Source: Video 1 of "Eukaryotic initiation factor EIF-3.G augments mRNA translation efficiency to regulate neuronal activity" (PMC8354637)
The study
The authors ask how a subunit of the eIF3 translation initiation complex acts in the cholinergic motor neurons of the ventral cord. They use worms with an overactive acetylcholine receptor subunit, acr-2(gf), and a missense mutation in eif-3.G, and score locomotion and convulsions, defined as contractions that briefly shorten the body.

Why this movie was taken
It is the wild-type (N2) reference in a set of four behaviour movies; the others show acr-2(gf), the eif-3.G(C130Y); acr-2(gf) double mutant and the eif-3.G(C130Y) single mutant. An N2 worm is filmed on solid nematode growth medium. The image is a single greyscale view with no fluorescent marker or colour code. The exact stage of the worm, the frame interval and the scale are not stated, and no clock or scale bar is visible in the frames supplied. The file has 481 frames, of which only about 79 are distinct, so many are repeats.

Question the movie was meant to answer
How does a wild-type worm move on solid medium, and does its body length or posture change as it does so?

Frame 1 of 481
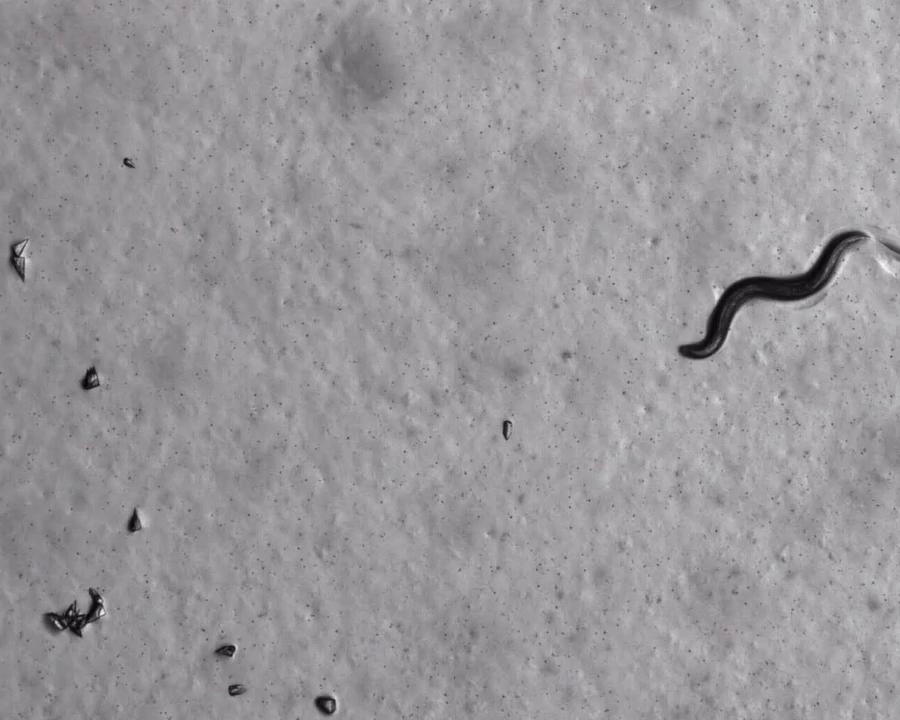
The subject is a wild-type C. elegans crawling, or poised to crawl, on agar, and its posture is a readout of its motor circuit. In C. elegans generally, the worm lies on its side and bends dorsoventrally. Cholinergic motor neurons in the ventral cord excite body-wall muscle on one side while also driving GABAergic neurons that relax the opposite side (PMC2787625). Proprioceptive coupling helps pass each bend along the body. Thrust arises because the water film presses the worm into a shallow channel, so each segment slides along its length far more easily than sideways (PMC2430527). Because the fluid-filled body is pressurised, muscles contracting on both sides at once would shorten it. acr-2(gf) convulsions are thought to arise this way: the overactive receptor drives cholinergic neurons too hard while GABAergic output falls (PMC2787625). This N2 animal gives the baseline against which eif-3.G effects are judged.

Here the worm holds a smooth S-shaped wave, with bends alternating in side along its length, so contraction is probably out of phase between dorsal and ventral muscle rather than simultaneous. The blunt, curled end facing open agar is probably the head, and the opposite end tapers like a tail. A groove already trails from the tapered end, which suggests travel toward the blunt end, but one frame cannot confirm that, or whether body length stays constant.

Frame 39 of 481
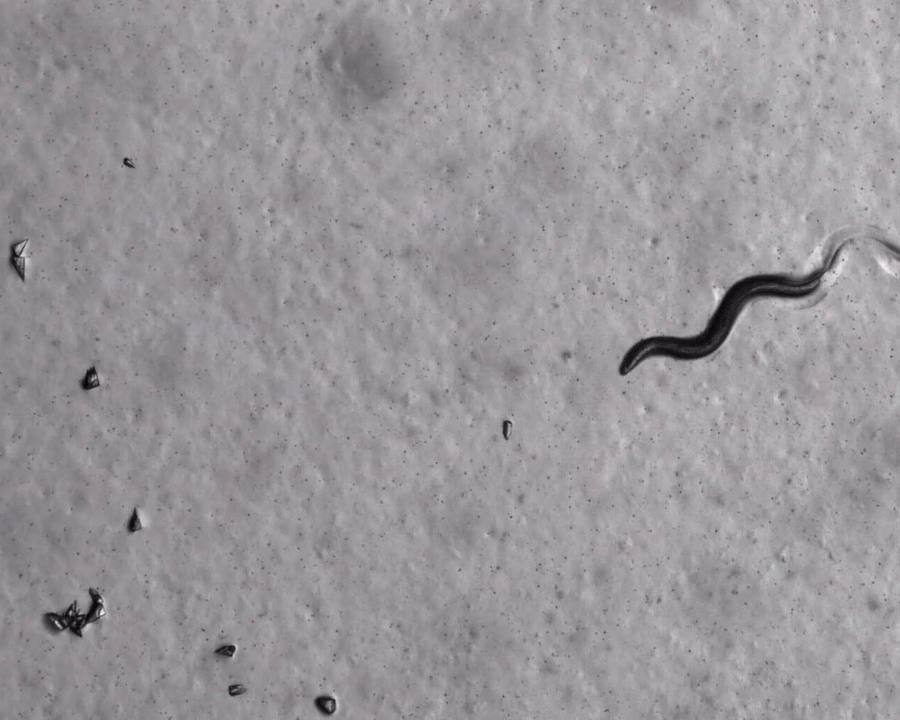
The worm is crawling forward, propagating its bending wave from head to tail. The blunt end leads into fresh agar, supporting the earlier guess that it is the head. That head swings from one side to the other and starts a new bend, while the existing bends stay almost fixed on the agar as the body slides through them. The wave therefore travels backward along the body about as fast as the worm advances, with little sideways slip. The tapering tail follows the same path and leaves a groove that preserves the earlier curve.

Forward crawling in C. elegans generally relies on B-type cholinergic motor neurons, with proprioception helping each segment copy the bend ahead of it; that activity is inferred here. The worm gains roughly a quarter of its length without obvious shortening, although the groove blurs the exact tail tip. Alternating bends persist, so no convulsion is evident.

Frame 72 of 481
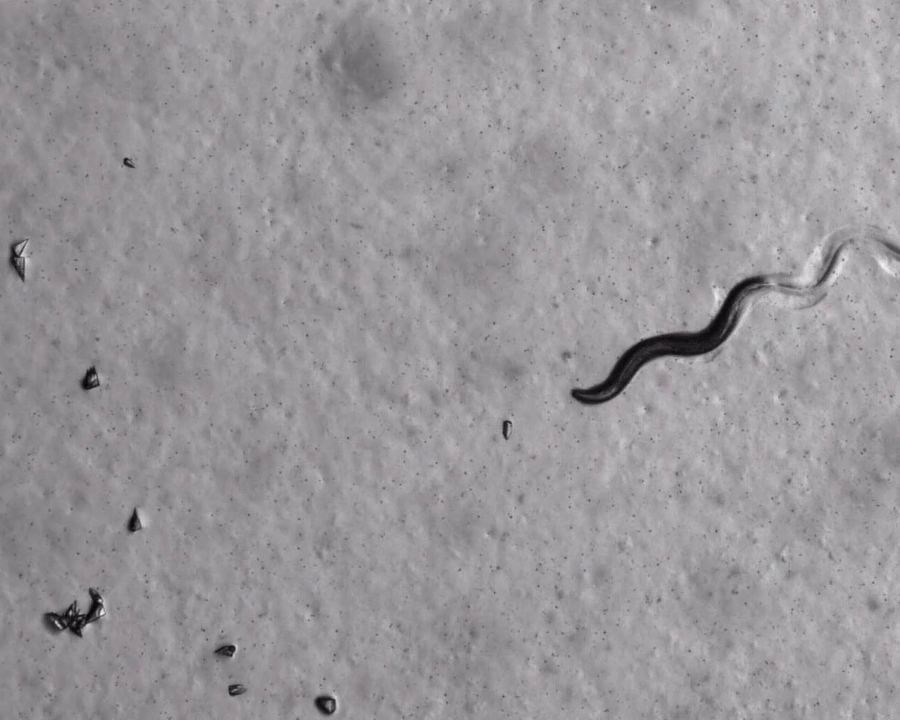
The worm keeps crawling forward and starts the next half-wave at its head. The head first extends along its existing bend, then swings to the opposite side, switching which side of the head and neck is shortened. In other work, SMD head motor neurons follow these bends in antiphase, with SMDD most active in dorsal bends and SMDV in ventral ones (PMC6010301); their activity here is inferred.

Behind the head, the established bends remain nearly fixed on the agar. The bend that was in the anterior body now lies nearer mid-body, while the tail slides out of the rearmost curve and leaves it as an empty groove. This fits segments passing on the bend ahead of them, with slip still small.

Head and tail advance by similar distances, roughly a quarter of a body length, so the worm shows no clear shortening, though the thin tail blends into the groove. Repeated frames make the movement look stepwise, so they cannot show true pauses or speed.

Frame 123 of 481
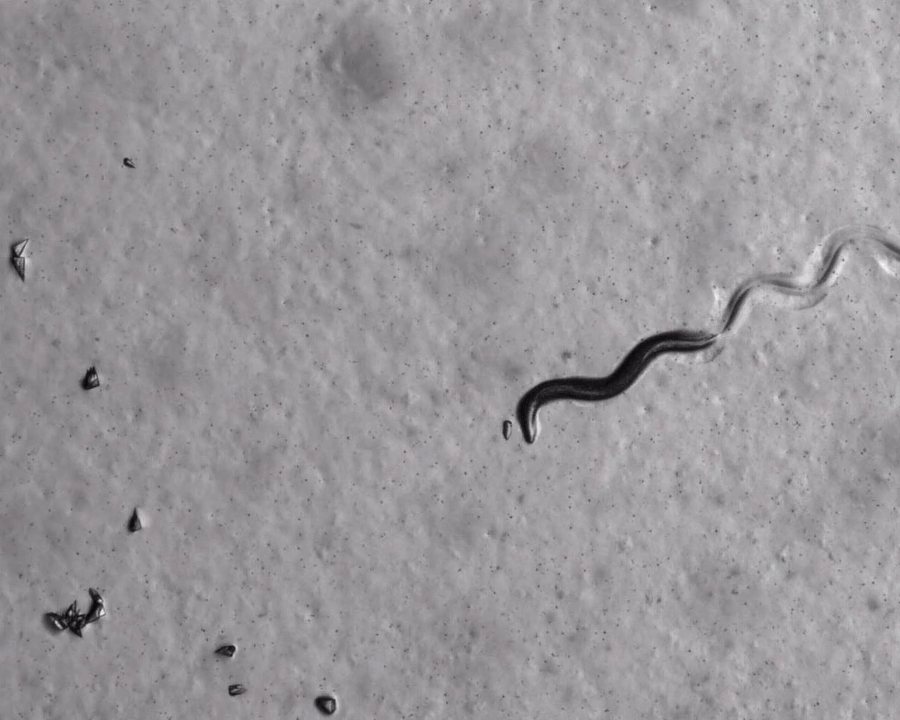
The worm adds another half-wave while still crawling forward, and this head bend is tighter than those behind it. The head first extends and straightens, then swings to the opposite side until it points almost at right angles to the neck. Muscle on the newly concave side is presumably contracting while the other side relaxes, though dorsal and ventral cannot be told apart here.

The deeper bend may be steering, since a larger head swing on one side can redirect the path. The head turns beside a small object, but contact is not clear, so a touch response is only a possibility.

Behind the neck, the older bends stay almost fixed on the agar as successive segments slide through them, again with little slip. The tail leaves another curve as empty groove. Head and tail both advance roughly a third of a body length along the track, so the worm shows no clear shortening. Strong bending at one end without body-wide contraction is steering-like posture, not a convulsion.

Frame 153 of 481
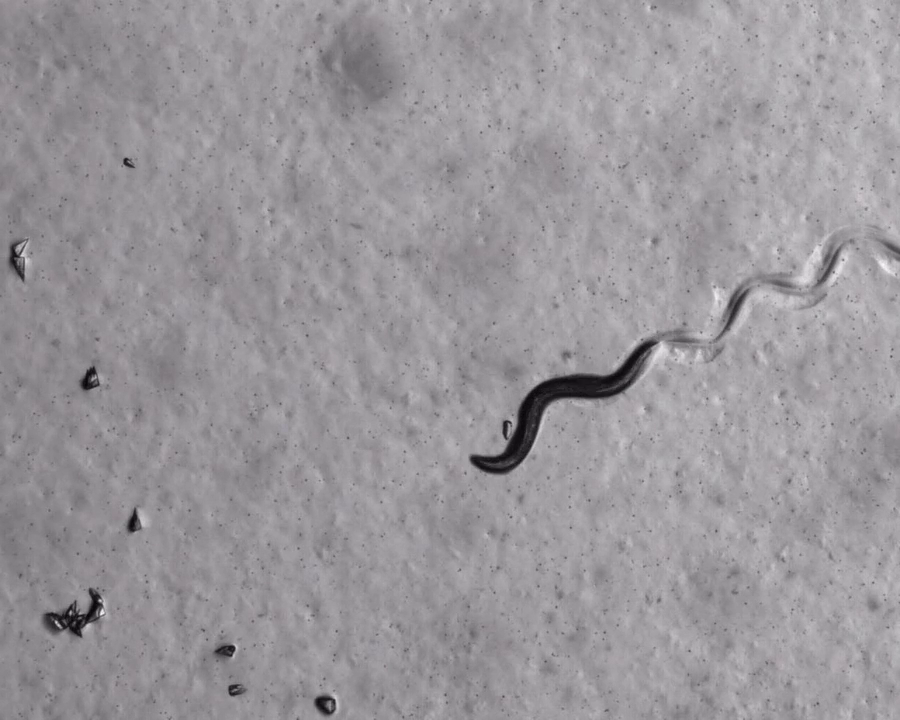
The worm answers its deep head bend with a swing to the opposite side, so forward crawling continues without a stop or turn. The head first extends, then sweeps back and ends hooked the other way, presumably as head muscle contraction switches between dorsal and ventral sides. As the neck follows, the earlier near-right-angle bend opens into a shallower curve, so the body does not copy every head bend at full depth. That makes the bend look more like an exaggerated swing with a modest steering effect than a committed sharp turn.

The neck passes close beside the small object, which stays put, and the worm does not reverse. This gives no support for an avoidance response to touch, though light contact remains possible.

Farther back, the bends stay nearly fixed on the agar while the tail leaves another stretch of empty groove. Head and tail each advance about a quarter of a body length, so there is still no clear shortening or convulsion.

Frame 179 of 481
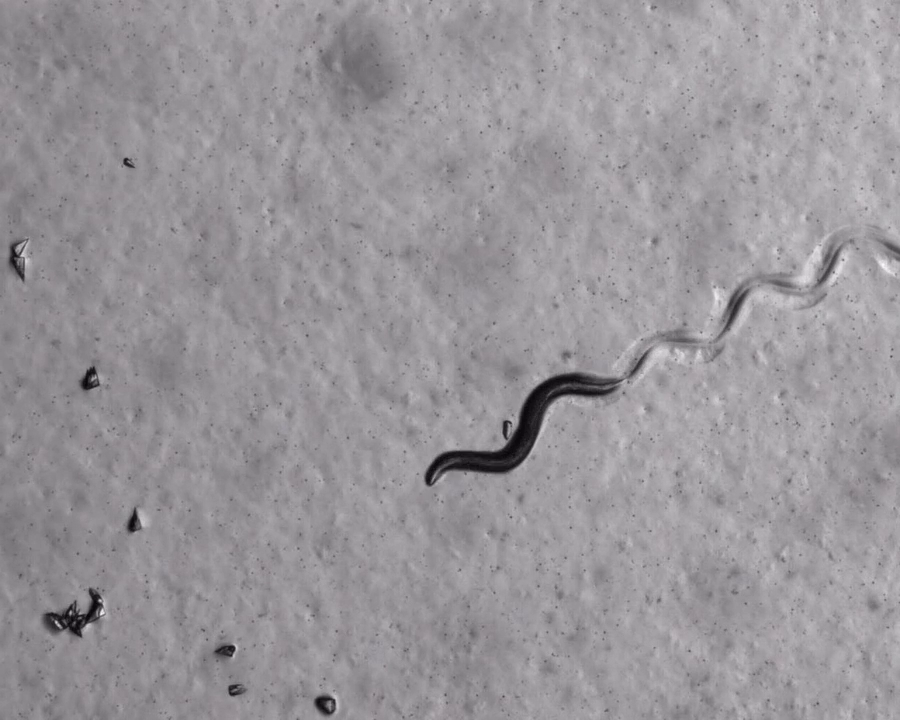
The worm begins another half-wave at its head and passes the previous one back into the body, so the forward rhythm carries on unbroken. The hooked head first straightens as it pushes into fresh agar, then its tip curls to the opposite side. That order fits one side of the head and neck musculature relaxing before the other side becomes dominant, though muscle activity itself is not seen.

The bend that lay just behind the head stays almost in place on the agar, opens slightly and is now occupied by the anterior body. Behind it, the steep stretch left by the earlier deep head swing is held without opening further. Both bends therefore behave alike: the head overshoots, and the body keeps a shallower, stable copy. The overall heading changes little because the opposite head swing brought the path back, so the earlier deep swing had at most a modest steering effect. The flank slides past the small object without a reversal.

Head and tail each advance about a fifth of a body length, and length along the curved midline looks unchanged, with no sign of convulsion.

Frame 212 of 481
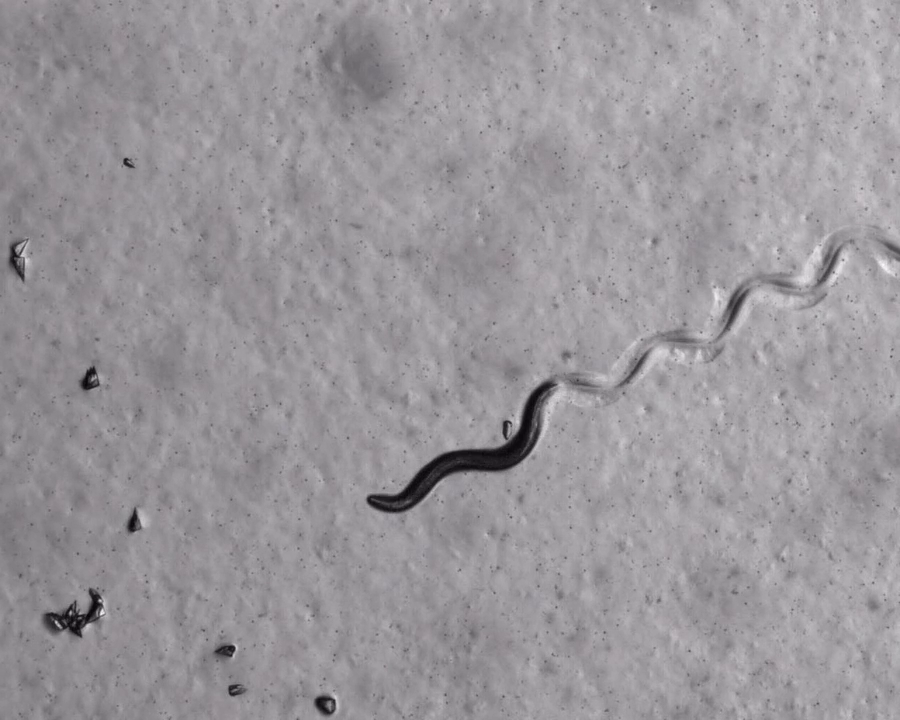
The worm completes another head swing and keeps crawling forward, adding a bend at the front as its tail leaves the rearmost one. The head first straightens and pushes into fresh agar, then hooks to the opposite side late in the interval. The slight curl seen earlier just behind the tip has become an established anterior bend. This again fits a handover between opposing head and neck muscles, with proprioceptive coupling probably carrying the bend backward.

Because a bend is gained at the head as one is lost at the tail, the body keeps roughly the same wave pattern while moving through it. The mid-body bend beside the small object stays nearly fixed on the agar and is now occupied by more posterior segments.

Head and visible tail each advance about a quarter of a body length, and midline length is unchanged within the uncertainty of the tail tip. This remains alternating contraction, with no convulsive shortening.

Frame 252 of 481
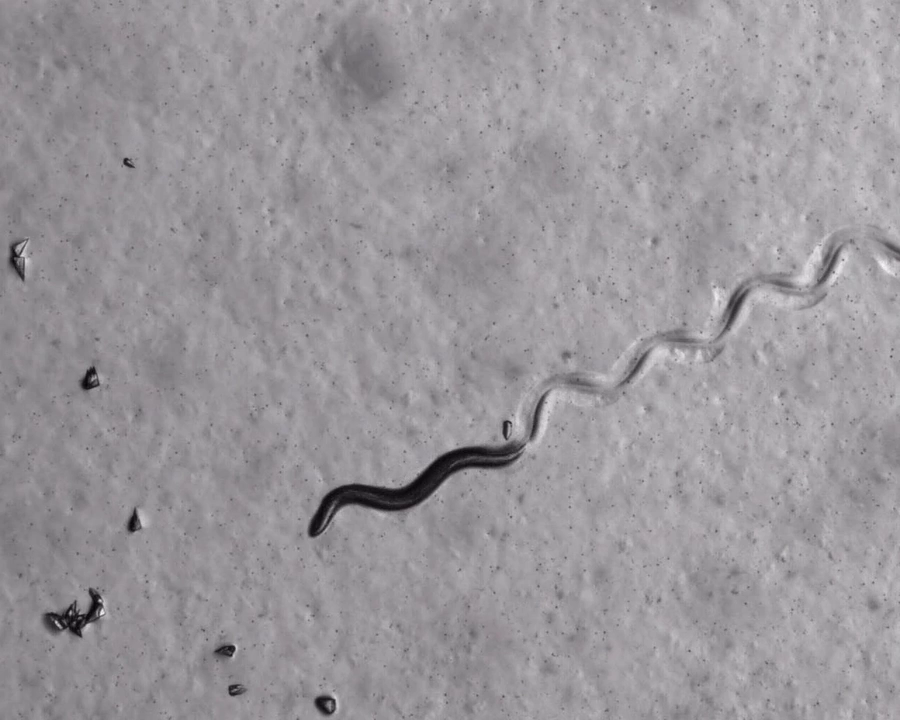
The worm completes another head swing while crawling forward, and its tail clears the bend beside the small object. The head first pushes onward along its existing curve, then the tip hooks to the opposite side, and the hook deepens until the head points steeply across the neck. The bend thus starts at the tip and grows to include the neck, as expected if head muscles set the phase and body segments follow, probably through proprioceptive coupling.

The two bends behind the neck stay almost fixed on the agar and are now occupied by more posterior segments, so slip remains small. The whole visible body has now passed the object without a reversal, which further weakens the idea of an avoidance response.

Head and visible tail each advance about 30% of a body length along the track, and midline length appears unchanged, although the groove still obscures the tail tip. The strong bending remains local and alternating, with no convulsive shortening.

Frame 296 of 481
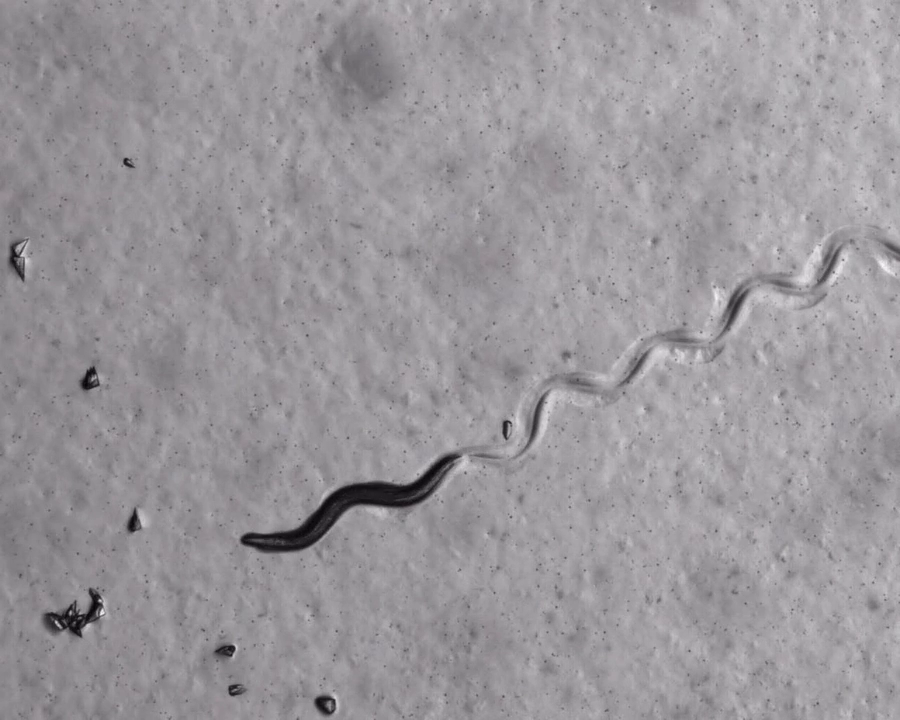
The worm reverses its last head swing and adds the next half-wave in front, still crawling forward. The steeply hooked head first pushes out and straightens, then its tip curls to the opposite side. That curl grows until the head and neck form a new, shallow bend. Starting the swing at the tip again suggests that head muscles set the phase, with the dominant side switching between dorsal and ventral.

The steep angle behind the head opens somewhat as the neck follows, but its crest stays almost fixed on the agar and is now occupied by the anterior body. This bend is therefore kept in place while losing some of its depth, and the overall heading hardly changes. Deep head swings probably adjust the path only slightly here.

The tail slips out of the rearmost bend near the small object. Head and visible tail each advance about a quarter to a third of a body length, with midline length unchanged within the tail-tip uncertainty and no convulsion.

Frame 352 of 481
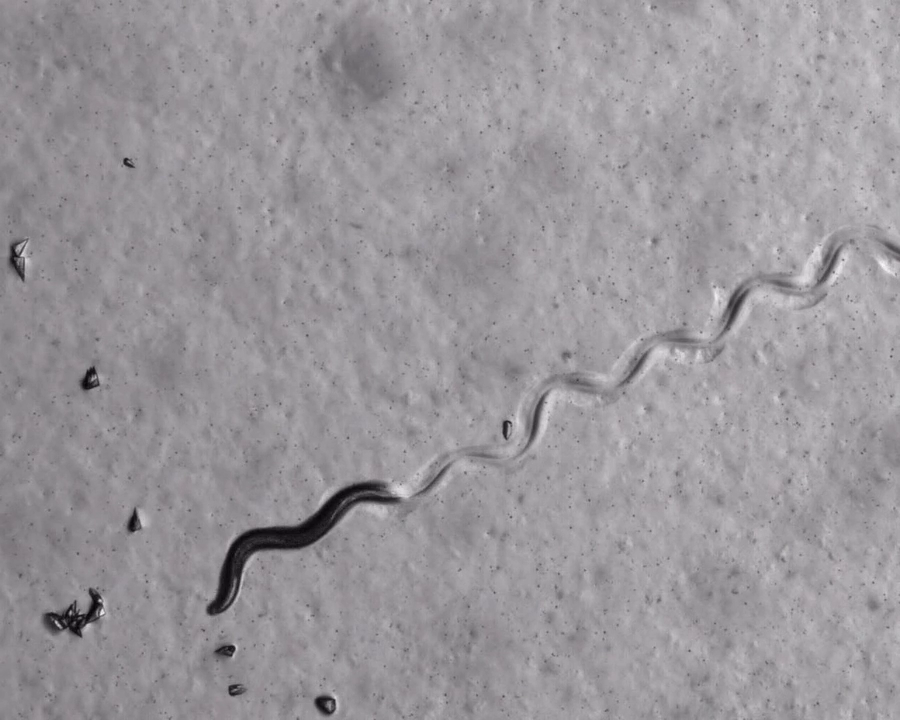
The worm swings its head to the opposite side again while crawling forward, and the neck follows with a shallower version of the same bend. The tip flips over early, the curl deepens until the head stands almost at right angles to the anterior body, and the head and neck then extend in that direction. Late in the interval the tip begins to hook back, starting the next half-wave. This order fits opposing head muscles alternating and the neck copying the bend, probably through proprioceptive coupling.

The head reaches about 100 degrees to the body behind it, but the neck settles at about 70 degrees. This closely repeats the deep swing beside the small object, so the head again overshoots and the body keeps a reduced bend. That earlier swing was followed by little change of heading, so depth alone does not show that the worm is turning; the next swing back matters as much.

The older bends hold their place on the agar as the body slides through them. Head and visible tail each advance roughly 30% of a body length along the track, so midline length appears unchanged and there is no convulsive shortening.

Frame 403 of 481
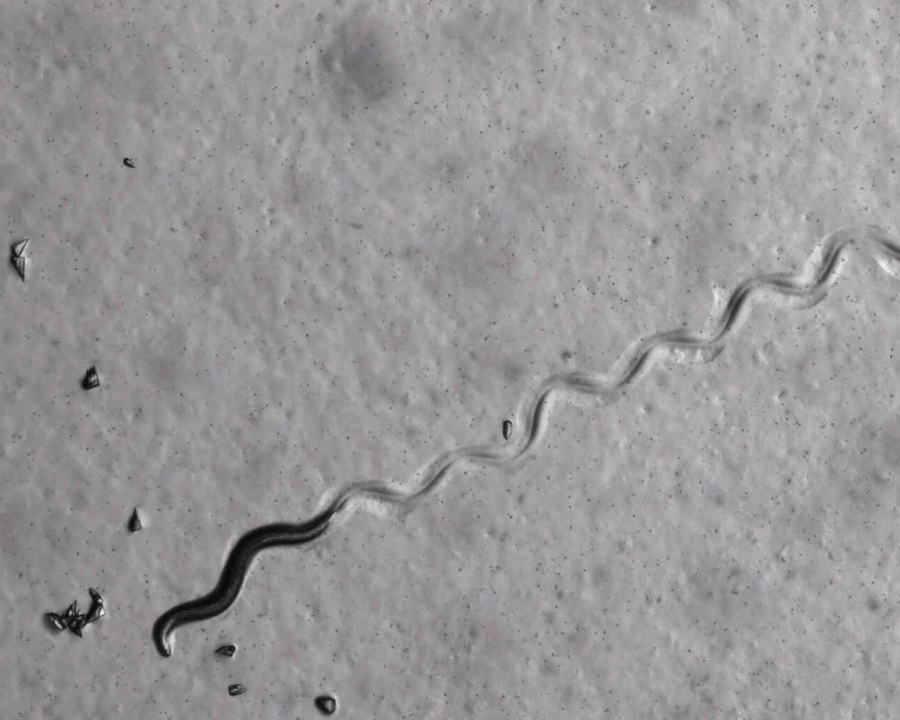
The worm completes one head swing and begins the opposite one while crawling forward. Its head first hooks away from the steep bend and extends along that new direction. The tip then curls back the other way, and the curl deepens until the head stands almost at right angles to the neck. The bend again starts at the tip, consistent with alternating dominance of opposing head muscles, although their activity is not seen.

The anterior body now occupies the earlier steep bend, which stays nearly fixed on the agar and opens only slightly. The swing away from it falls short: the neck settles about 15 degrees steeper than the matching stretches of the older track, before the head swings deeply the other way. The path has therefore begun to turn modestly, and the cause visible here is a weak return swing rather than one unusually deep bend. The heading shifts within an unbroken rhythm, without a sharp turn.

The tail leaves another curve as empty groove. Head and visible tail advance by roughly 25–30% of a body length, so midline length appears unchanged within the tail-tip uncertainty, with no convulsion.

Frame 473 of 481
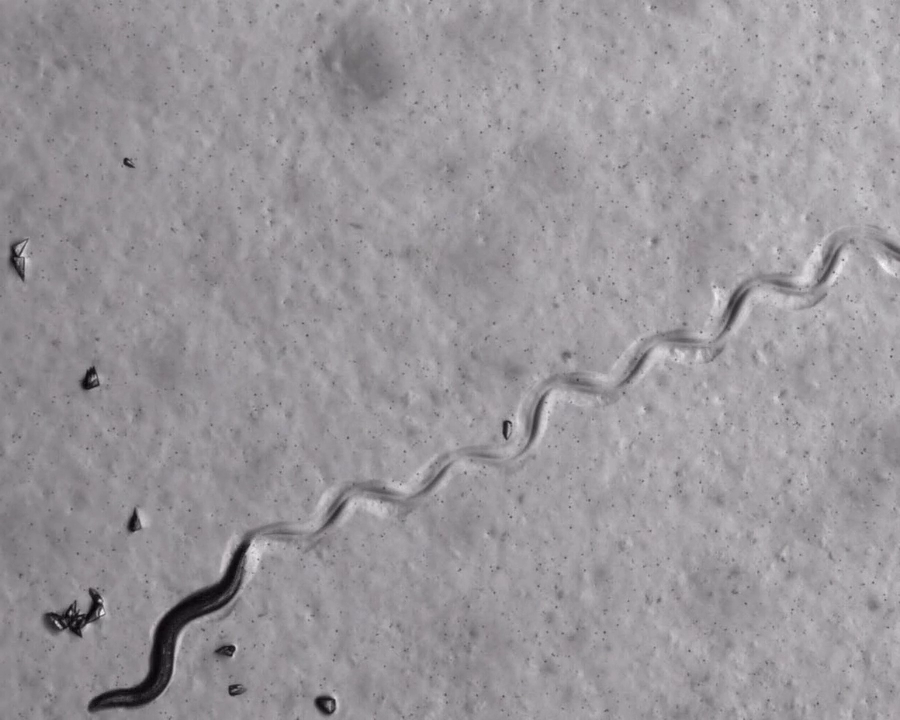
The worm completes its deep head swing, passes it to the neck, makes the opposite half-wave and is just starting to curl back again, still crawling forward. The hooked head first extends into fresh agar, so the neck takes up a steep bend. The tip then curls to the other side, and the head extends along that new direction before its tip dips back. This again fits opposing head muscles alternating, with proprioceptive coupling probably carrying the bend backward.

The neck settles at about 80 degrees, steeper than the previous bend on that side, and the weak return bend behind it now lies at mid-body. The whole body therefore points about 13 degrees more steeply than at the start of the interval. This strengthens the case for gradual steering by uneven successive bends, without a reversal or sharp turn. The mid-body bend flattens a little, leaving a strip of groove beside the flank, so sideways slip is small but not zero.

Head and visible tail each advance about 40% of a body length, and midline length stays unchanged within the tail-tip uncertainty. Across the frames examined, this N2 animal therefore shows changing posture without convulsive shortening.

